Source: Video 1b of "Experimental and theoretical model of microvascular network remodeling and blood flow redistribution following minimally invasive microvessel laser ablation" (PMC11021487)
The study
The authors use a multiphoton laser to cut selected arteries and veins in the skin of living mice fitted with a dorsal skinfold window chamber, then follow the vessel network for up to 30 days.

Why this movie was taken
It revisits ablation Region 1, where an artery and vein pair was cut, on day 20 after ablation. The mouse carries αSMA-DsRed (smooth muscle) and Tie2-GFP (endothelium), but the frames seen are bright-field: red is blood inside vessels. Brown marks scar at the ablation site. Single round field; the view differs between first and last frames. "A" and "V" presumably label artery and vein; a yellow arrowhead is overlaid near the brown area. Frame interval and scale are not stated.

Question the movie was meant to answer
What do the vessels in and around the ablated region look like at this time, and how does blood move in them?

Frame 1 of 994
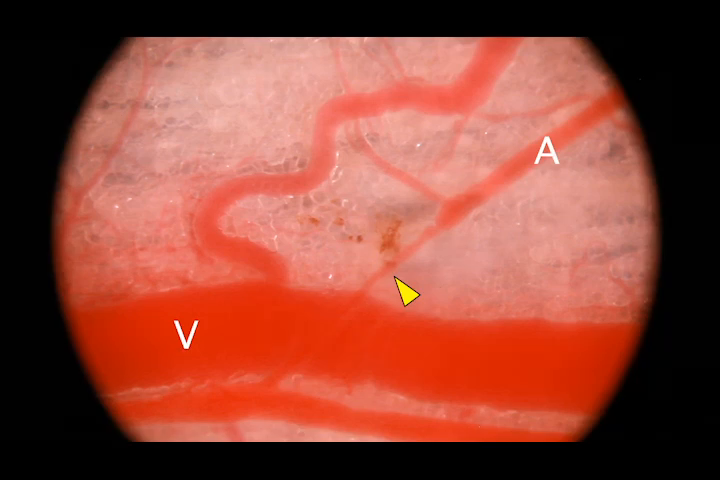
This is the microcirculation of living mouse skin, in which arteries deliver blood through smooth-muscle-wrapped arterioles to capillaries, and thin-walled, wider veins collect it. Haemoglobin provides the contrast, so the frame shows blood-filled lumens rather than vessel walls. A large vein (V) crosses the tissue and receives a tortuous tributary; the slimmer vessel running alongside it is probably its companion artery. Small round to polygonal cells around the tributary look like adipocytes.

The experiment cut an artery-vein pair here 20 days earlier, and asks whether the vessels have reconnected or blood has been rerouted. The brown deposits mark the scar, and their colour probably reflects iron left by macrophages digesting leaked red cells.

The artery (A) is wide and blood-filled as far as a side branch beside the scar, and there joins a much narrower red channel, which continues past the arrowhead to the large vein and seems to cross it toward the companion vessel. On day 6, the same region showed the artery ending bluntly with no blood-filled channel to the vein, so this is probably a regrown or reopened connection. The cut vein then drained through a mesh of small vessels around the scar, so the tributary's loop probably enlarged from that bypass. One frame cannot show whether, or which way, blood moves.

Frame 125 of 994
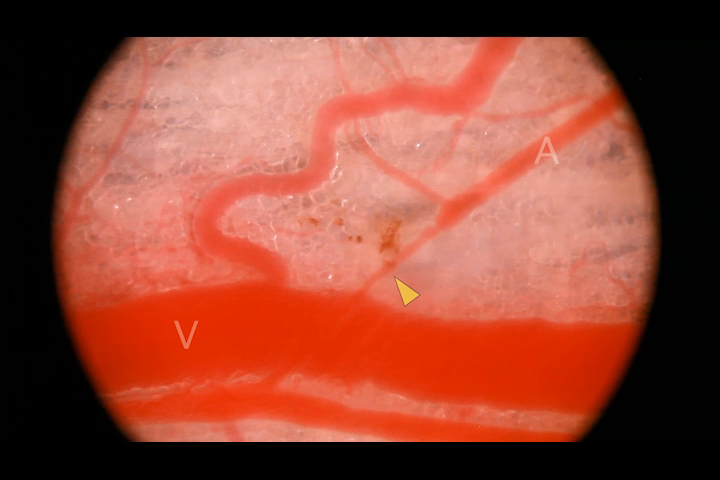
Blood is moving, and it leaves the scar rather than approaching it. Faint light and dark streaks, uneven packing of red cells, travel up the artery away from the scar at about one artery width per 20 frames, while other streaks run out along the side branch at roughly half that speed. Two outflows from one junction need an inflow, and the only other vessel there is the thin channel, so it must be feeding both. No streaks can be followed inside the channel, which fits fast flow through a narrow tube.

The channel is traceable across the large vein to the companion vessel, supporting an arterial bridge over the vein that reconnects this segment to its feeding artery. On day 6 blood in the same artery ran the other way, toward the cut, so the reconnection has reversed it. The channel is about two-fifths as wide as the artery it supplies, so it is probably the main resistance on this path.

The tributary runs faster, carrying its streaks round the loop to the large vein, which confirms it as a draining vein. Artery, side branch and channel keep their calibre, so arterial smooth muscle shows no visible change in tone.

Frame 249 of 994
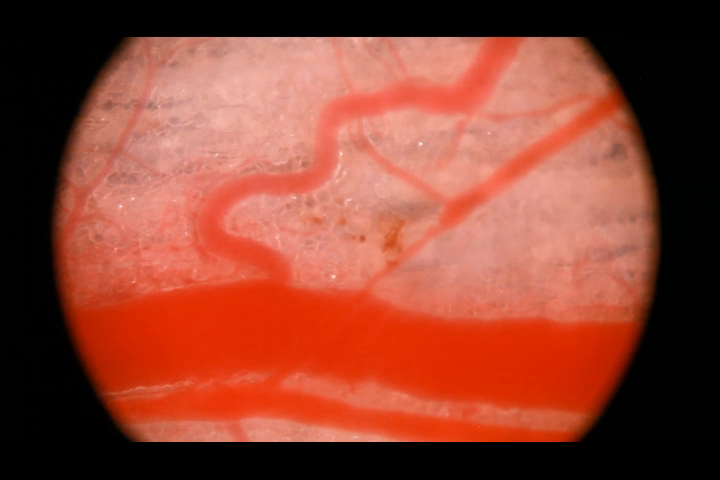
Flow keeps the same pattern. Streaks still leave the junction up the artery at about one artery width per 20 frames and out along the side branch, and the tributary still carries blood to the large vein. With speed and calibre both steady, the thin channel is supplying the two outlets at a roughly constant rate. With the overlaid arrowhead gone, it can be followed past the brown deposit without an obvious gap. The fine vessels beside the tributary's loop look crisper at the end, which fits a small focus shift better than newly perfused capillaries.

The tributary's course suggests how the venous side healed. It first runs roughly parallel to the artery, then swings wide around the scar before joining the large vein. On day 6 a mesh of fine vessels carried venous blood around the cut along a similar curve; here a single wide loop does. Probably a few of those vessels took most of the drainage and widened, since endothelium senses higher shear and vessels enlarge in response, while others shrank.

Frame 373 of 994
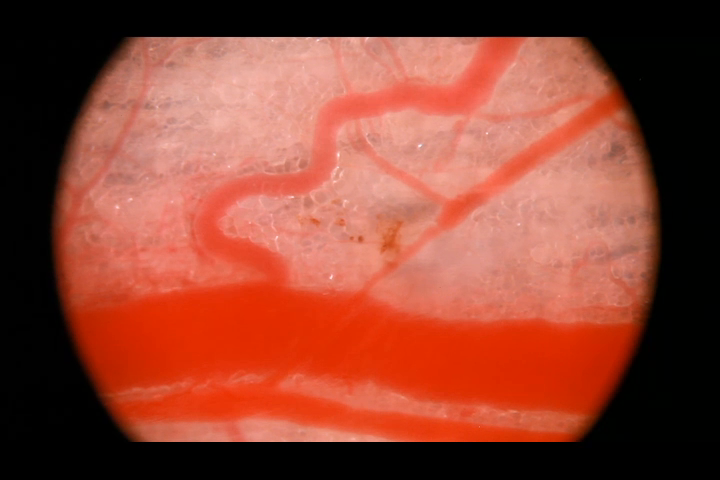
Blood is slowing in the artery: its streaks still move away from the scar, but at about half their earlier speed by the end of the interval. The side branch, fed from the same junction, does not slow and if anything runs somewhat faster. Both vessels keep their calibre, so constriction of the visible segments does not explain it. A drop in supply through the thin channel should have slowed both outlets; rising back pressure at the artery's far end would slow the artery and push more blood into the side branch. That is the likelier explanation, probably from collaterals that took over the supply after the cut, though the source is out of view.

The thin channel opens abruptly into the full-width artery just before the side branch. A gradual taper would be expected of an artery simply adapting to flow, so this step more likely marks the edge of the laser injury, where a regrown channel meets the old artery. Blood at the wide end looks darker than just downstream, perhaps because the lumen is deeper; it is not stagnant, since streaks leave from there.

Focus also shifts, softening the fine vessels beside the loop and sharpening the probable adipocytes, which supports the earlier reading that those vessels had not newly filled.

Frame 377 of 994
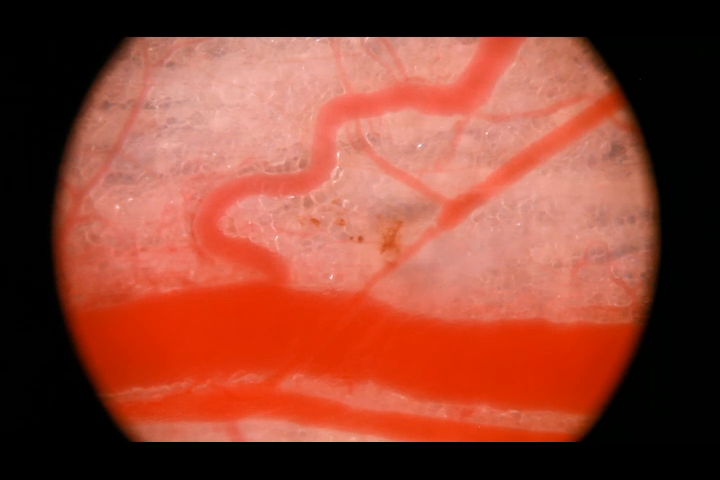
The network did not visibly change over these four frames: the artery, its thin feeding channel past the scar, the looping tributary and the large vein all keep their calibre and remain filled with blood. This is probably too short for remodelling, so it says little beyond the absence of a sudden constriction or a lost connection.

The thin channel stands out slightly better where it crosses the large vein, still lining up with the companion vessel beyond. This fits the proposed arterial bridge, but a small focus shift explains the gain in clarity better than a surge of blood through it. The faint unevenness within the artery is red cells packed unequally as they move; the streaks belong to the same slowing train that travels away from the scar, and over so few frames they advance only a small fraction of the vessel's width.

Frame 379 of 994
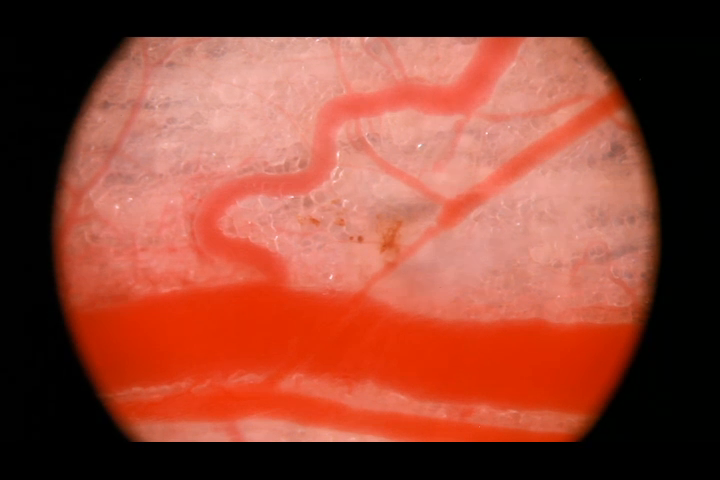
The network did not visibly change over these two frames: the large vein, the artery and its thin continuation, and the looping tributary keep their calibre and stay blood-filled. The fine vessels above the tributary and the tissue beside the large vein look slightly crisper, but they were already there, so a change in image sharpness explains this better than capillaries newly filling.

The clearer view does show the microvessels on the far side of the artery from the scar. Beside the large vein, a fine vessel curves around a small cluster of probable adipocytes, and another short segment lies nearby. Fat is known to have a dense capillary supply, so these are probably capillaries or small venules serving the fat cells. Their red content shows that blood is present in tissue near the injury, but no red cells can be followed along them, so perfusion there is still unproven.

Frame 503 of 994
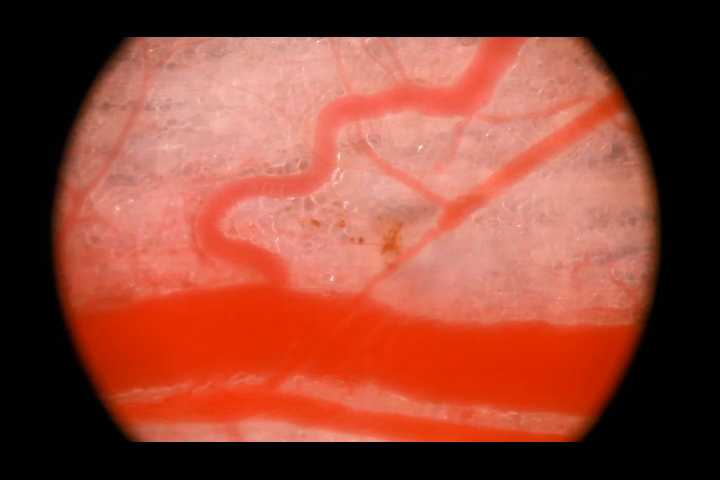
Flow has been redistributed at the junction beside the scar. Streaks in the artery still creep away from the scar, but now take about 50 frames to cover one artery width, against 20 at the start, while the side branch has sped up to two to three times its earlier speed. Neither vessel changes calibre, so the shift reflects pressures rather than local muscle tone: blood arriving through the thin channel meets more opposition along the artery and takes the side branch instead. The tributary keeps draining to the large vein at much its earlier speed.

Blood at the artery's wide end, where the side branch leaves, stays darker than blood just downstream. Red cells are moving through it, so a passing clump would have been carried away; a deeper lumen, or red cells spreading and dividing where the narrow inflow opens out, explains a standing feature better.

The side branch can be followed up to the tributary, where it becomes hard to trace. It may pass beneath that vein to supply tissue beyond, but the link is unproven.

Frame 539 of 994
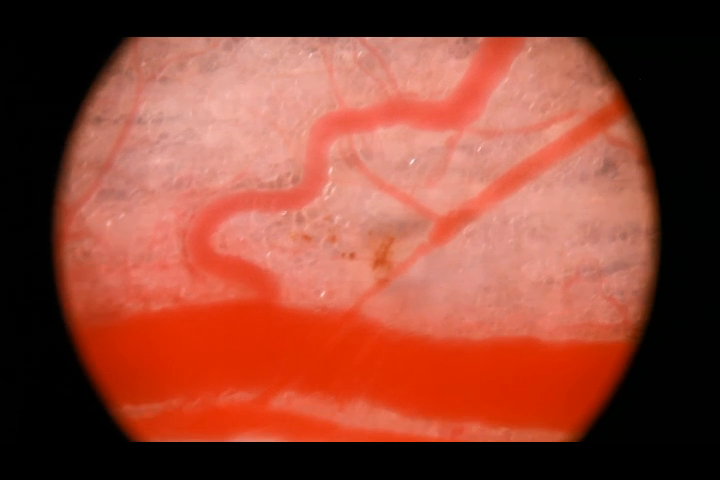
Blood in the artery still creeps away from the scar at its reduced speed, so it has neither stopped nor reversed. The artery, the side branch, the thin feeding channel and the looping tributary hold their calibre. All of them, with the scar deposits, shift together near the end, so the field was moved; the vessels did not contract or pulse.

The dark blood at the artery's wide end travels with the vessel and keeps a fairly sharp, slanting border with the paler blood downstream, reaching slightly past the side branch. That strengthens the case for a standing feature. Moving red cells pass along the artery from this end, so it is not a stagnant plug or a place where opposing streams meet; a deeper lumen, or a pocket of packed red cells at the edge of the inflow, remains possible.

The shift also brings more of a fine vessel beside the artery into view, farther from the scar. It is possibly a branch, which would give blood another outlet along the artery, but its origin and flow are not resolved.

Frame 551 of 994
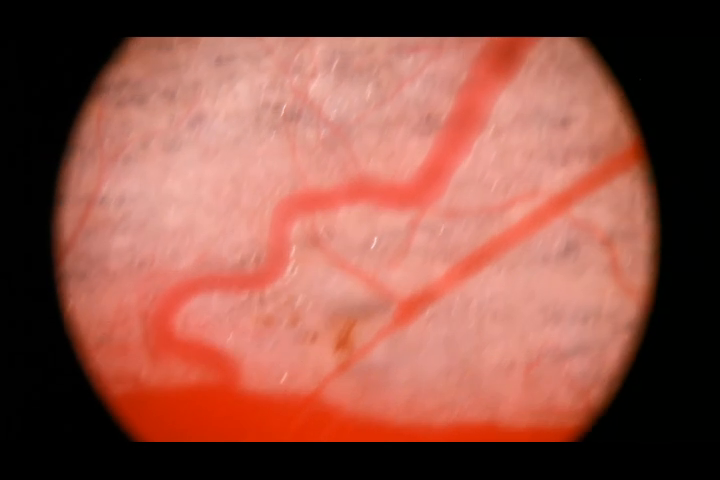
The network keeps its state while the field moves away from the large vein, up the tributary and down the artery: artery, thin channel and tributary move together without a convincing change in calibre, so this is neither vasomotion nor remodelling. The motion blur hides the red-cell streaks, so flow cannot be followed here.

The newly exposed upstream part of the tributary is wide and fairly straight before its bends begin. Its blood is unevenly dark, with a marked patch at the far end. In veins, blood streams from separate branches often run side by side before mixing, so moving blood could look like this; a deeper lumen could too.

The fine vessel beside the artery is now seen to curve away into the tissue from close to the arterial wall. That makes a branch of the artery beyond the scar more plausible, though the junction is not sharp enough to confirm. The dark wide end remains at the side branch, again favouring a standing feature. Late blurring of the small vessels is a focus or motion effect, not lost perfusion.

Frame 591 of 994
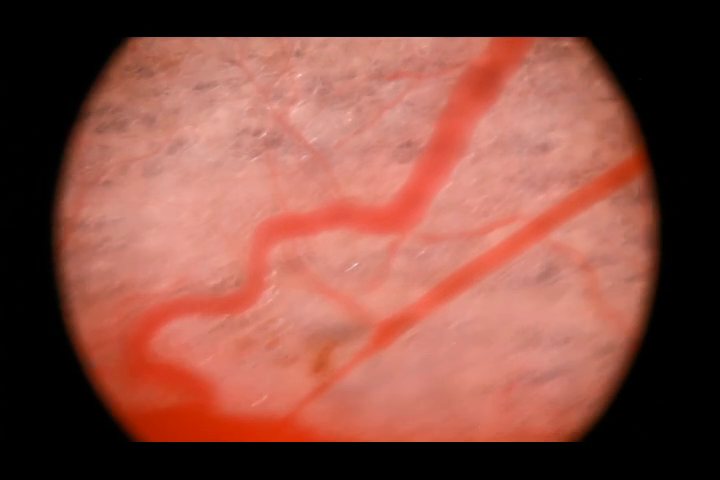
Blood still leaves the scar slowly along the artery while the tissue is sharp, and the tributary still drains briskly toward the large vein, so the redistributed pattern persists. Vessel calibres hold; the closing shift and blur come from field movement and lost focus.

The side branch is seen to split into finer vessels just before the tributary, and a thin vessel emerges on the opposite side roughly in line with one of them. This strengthens the idea that the branch passes under the vein and feeds tissue beyond, giving blood from the thin channel an outlet before the slow artery, though the crossing itself stays hidden. A fine vessel that starts beside the artery runs to the tributary's sharp bend, and the faint streaks in it move toward the tributary, so it is a venule. Beyond the tributary, a darker fine vessel with a thinner companion reaches its wall among probable adipocytes, likely another venule draining fat.

The dark patch in the tributary moves with the vessel and keeps its place along it although the blood is flowing, so a drifting clump of red cells is excluded; a deeper lumen or a steady inflow fits better. The scar deposits resolve into separate granules, consistent with iron-laden macrophages.

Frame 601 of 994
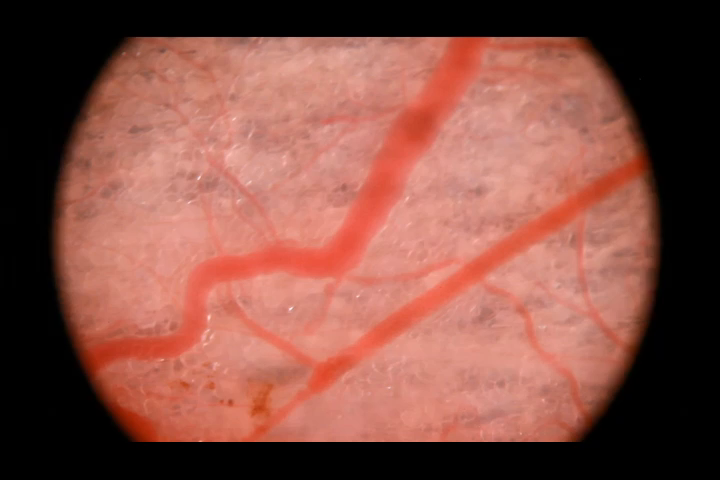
The network holds its state: artery, thin channel and tributary keep their calibre while the field moves further along the artery, and small vessels dim and reappear only with blur. The movement is too great for flow to be followed in this interval.

The newly exposed tissue weakens the case for an arterial branch. The fine vessel curving away from the artery lines up across it with the one that runs to the tributary's sharp bend, where streaks were moving toward the tributary. The two are therefore probably one venule crossing beneath the artery to drain into the tributary, although the hidden crossing leaves an arterial branch possible. A second fine vessel meets the artery further from the scar, and faint traces on the opposite side leave the same doubt.

The tributary's dark patch is rounded, with paler blood on both sides, and a thin vessel reaches the wall close by. That fits a local inflow, perhaps entering from below, or a deeper lumen, better than a long venous stream.

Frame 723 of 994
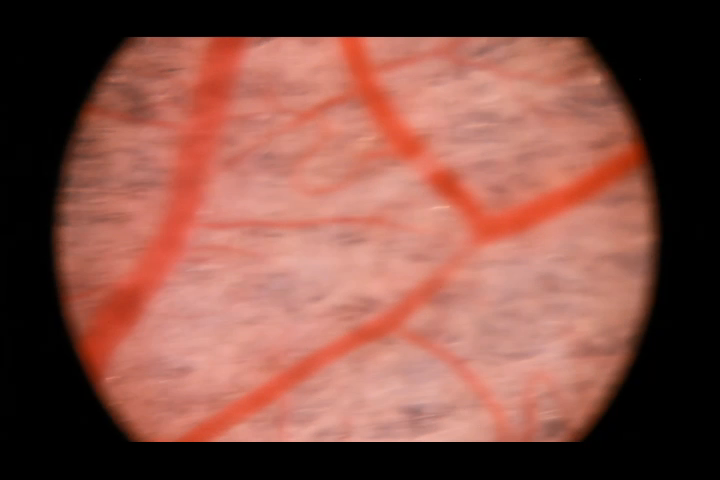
The artery and tributary keep their calibre as the field moves along the artery, and the artery now reaches a fork where two other wide vessels meet. Blood that entered through the thin channel was last seen running along this limb toward the fork, so the fork is where it meets the wider network. If those two limbs are already filled from elsewhere, their pressure would oppose it, which could explain the slow artery; field movement and blur prevent flow from being followed here. The limb from the scar is thinner and paler just at the fork, then fuller further along. It may be dipping deeper or locally narrowed, or carrying fewer red cells; at forks, red cells are known to favour the faster branch.

One wide limb shows a pale gap between dark bands. In the last two views the gap sits about the same distance from the fork, so it could be a plasma gap in slow blood or tissue covering the vessel.

A fine vessel leaves the artery at its bend, a better branch candidate than earlier ones, and it lies before the fork, so it offers another outlet. Others line up across the banded limb toward the tributary, favouring venules crossing beneath. The tributary's dark patch stays in place.

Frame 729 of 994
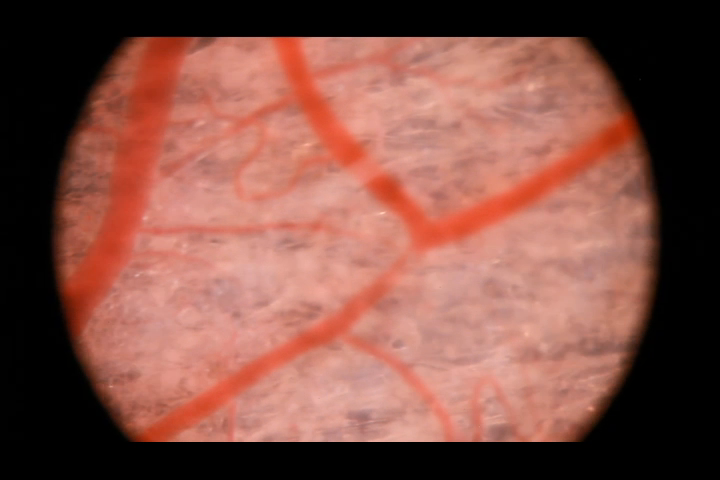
The network keeps its state: the three arterial limbs and the tributary hold their calibre while the field shifts and comes into better focus. The pale gap in the banded limb stays at the same distance from the fork. A plasma gap carried by brisk flow should have moved, so overlying tissue, a local thinning of the blood column, or plasma held in nearly still blood fits better.

The sharper view reveals a possible exchange route. A fine looping vessel leaves the small vessel that crosses the banded limb and runs toward the tributary, then curves back to the banded limb's wall close to the gap. If it joins there, arterial blood could pass through the loop into a venule and on to the tributary, but it could equally cross beneath. The limb from the scar still starts thin and pale at the fork, so blur alone does not explain that. The field moves too much over these few frames for red-cell streaks to be followed.

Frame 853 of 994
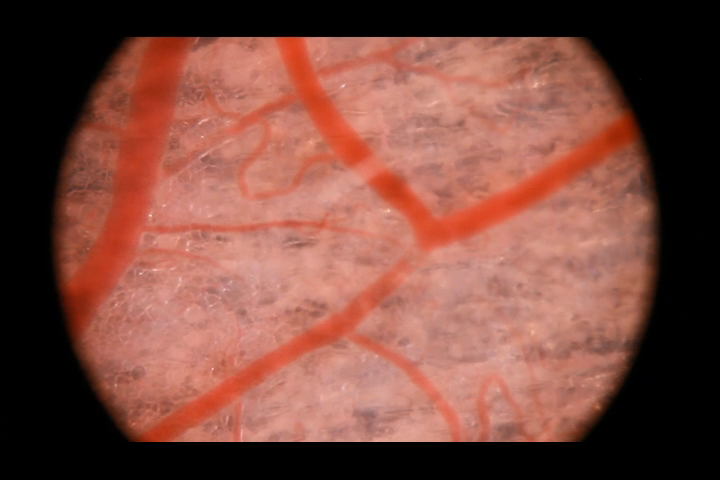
Blood coming from the scar reaches the bend in the artery and turns out of it. Streaks move along the limb toward the bend at roughly one limb width per 30 frames, and streaks in the fine branch at the bend run away from the artery about twice as fast or more. The remaining stretch, from the bend to the fork, shows no streaks moving clearly more than the surrounding tissue. The branch is therefore a true arterial outlet, and the stretch beyond it looks nearly stagnant, as expected where inflow from the scar meets comparable pressure from the fork. Red cells in the two wide limbs cannot be followed, so which way those limbs run is unknown. The arterial limbs and tributary keep their calibre, and the tributary still drains toward the large vein.

A faint pale strip seems to continue from the banded limb's gap into the tissue on the tributary side, so a connective-tissue strand, a nerve or an unfilled vessel probably crosses over the artery and hides its blood. Similar cover could explain the pale start of the limb from the scar.

The fine vessel draining toward the tributary extends as a thinner thread almost to the fork, and the loop reaches close to the banded limb's wall. Both are candidate routes from artery to vein, but neither junction is clear.

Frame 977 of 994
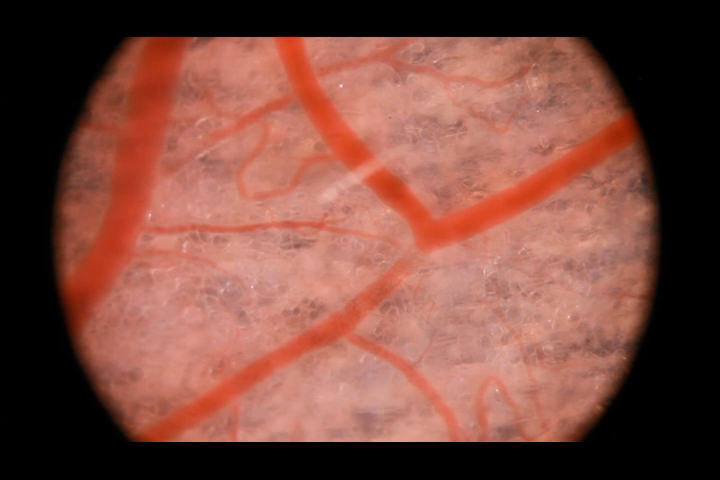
The standoff in the artery persists. Blood keeps moving from the scar to the bend and leaving by the fine branch, both slightly faster than before, while the stretch from bend to fork shows no clear movement. Allowing for their widths, the branch carries away most of what arrives, so little can be passing on to the fork. Stagnation here fits opposing pressures better than a blockage, since the lumen stays open and filled; slow back-and-forth movement too small to see is not excluded. The three arterial limbs keep their calibre, so there is no sign of vasomotion.

At this depth the strip over the banded limb has crisp edges and extends into tissue on both sides of the artery. That makes overlying tissue, such as a connective-tissue strand, nerve or unfilled vessel, the best explanation for the gap, and a plasma gap very unlikely. The pale start of the limb from the scar now looks mottled, with tissue texture across it, which favours it lying deeper under cover over a shortage of red cells.

The fine vessel draining toward the tributary can be followed as a continuous thread that bends close to the fork, strengthening it as a candidate artery-to-vein route, though no junction is seen. Faint capillaries appear among adipocytes beyond the fork, revealed by focus rather than newly perfused.

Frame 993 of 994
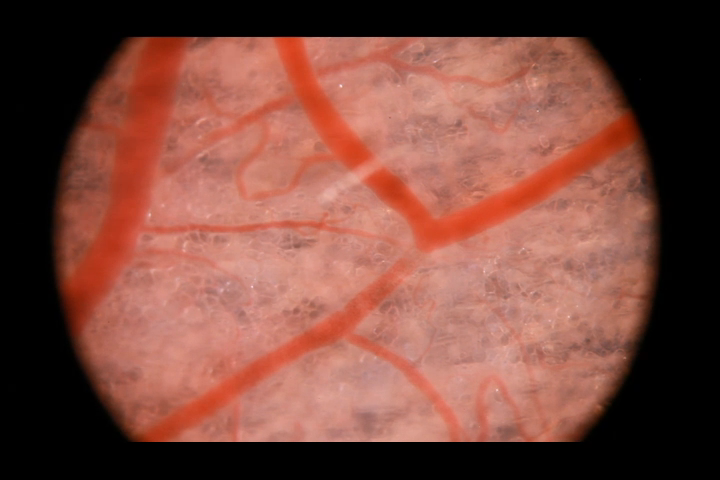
Blood still runs from the scar to the bend and out through the fine branch over these last sixteen frames, a little faster than before, while the stretch from bend to fork stays almost still. The tributary's streaks travel toward the large vein. The three arterial limbs and the tributary keep their calibre, again without visible vasomotion. The pale strip stays fixed across the banded limb, supporting tissue cover over a plasma gap.

Several fine vessels still converge on the tributary's wall. The thickest, which crosses the banded limb, dims as it approaches, as if dipping to join from beneath. That fits venules draining the surrounding fat, though their junctions and arterial connections remain uncertain.

At day 20, this movie therefore shows the cut artery refilled through a thin channel across the scar, with blood moving away from the scar into two branches, and an almost stagnant stretch where this restored supply meets the rest of the arterial network. The vein drains through a wide loop around the scar. Flow in the two wide limbs of the fork is not resolved.

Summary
In mouse skin, arteries deliver blood to capillaries and wider veins collect it; here haemoglobin marks the blood-filled lumens, and uneven packing of red cells makes faint streaks that show flow. Twenty days after an artery-vein pair was cut, the cut artery is refilled through a thin channel that passes the brown, probably iron-laden scar deposits and apparently crosses the large vein from its companion artery. From frame 1, streaks run from the scar up the artery and out along a side branch, while a tortuous tributary looping around the scar drains to the large vein. Between about frames 250 and 400 the artery's flow falls to roughly two-fifths of its earlier speed and the side branch speeds up two- to threefold, with no visible change in calibre. From about frame 539 the field moves along the artery to a fork with two other wide limbs. From frames 733 to 993, blood from the scar reaches a bend and leaves by a fine branch, while the stretch from bend to fork hardly moves. Small vessels that faded and returned did so with focus. Times are frame numbers because the interval is unstated.

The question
Largely answered for the injured artery and vein. The artery is reconnected and flows away from the scar; on day 6 it ended bluntly at the scar and flowed toward it. The channel's own streaks could not be followed, so its supply is inferred from two outflows at one junction. The vein has replaced a day-6 mesh of small vessels with one wide loop. Downstream, flow nearly stops between the bend and the fork. The authors' description of this recording reports stagnation and oscillation in one segment, caused by opposing pressure from collaterals; these frames show the near-stagnation and fit that cause, but do not measure pressure, and no clear oscillation could be separated from tissue movement. Flow in the two wide limbs, the large vein and the companion artery is not resolved, and absolute speed is unknown without scale or timing.

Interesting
1. The artery slows while the side branch from the same junction speeds up (frames 249 to 503). A loss of supply should slow both, so rising back pressure along the artery is likelier. I am confident of the redistribution, less so of the cause. Simultaneous high-speed tracking of labelled red cells at the junction and fork would test it.

2. The thin channel is about two-fifths as wide as the artery and widens abruptly into it. In the same region on day 30 the reconnected segment is much wider, so restored flow probably drove outward remodelling. Following αSMA-DsRed and Tie2-GFP daily would show whether endothelium bridges first and muscle follows.

3. A fine vessel from the tributary thins toward the fork, and another loops close to an arterial limb (frame 993). Either could connect artery to vein, but my confidence is low because no junction is visible. An intravascular dye bolus imaged in depth would test this.

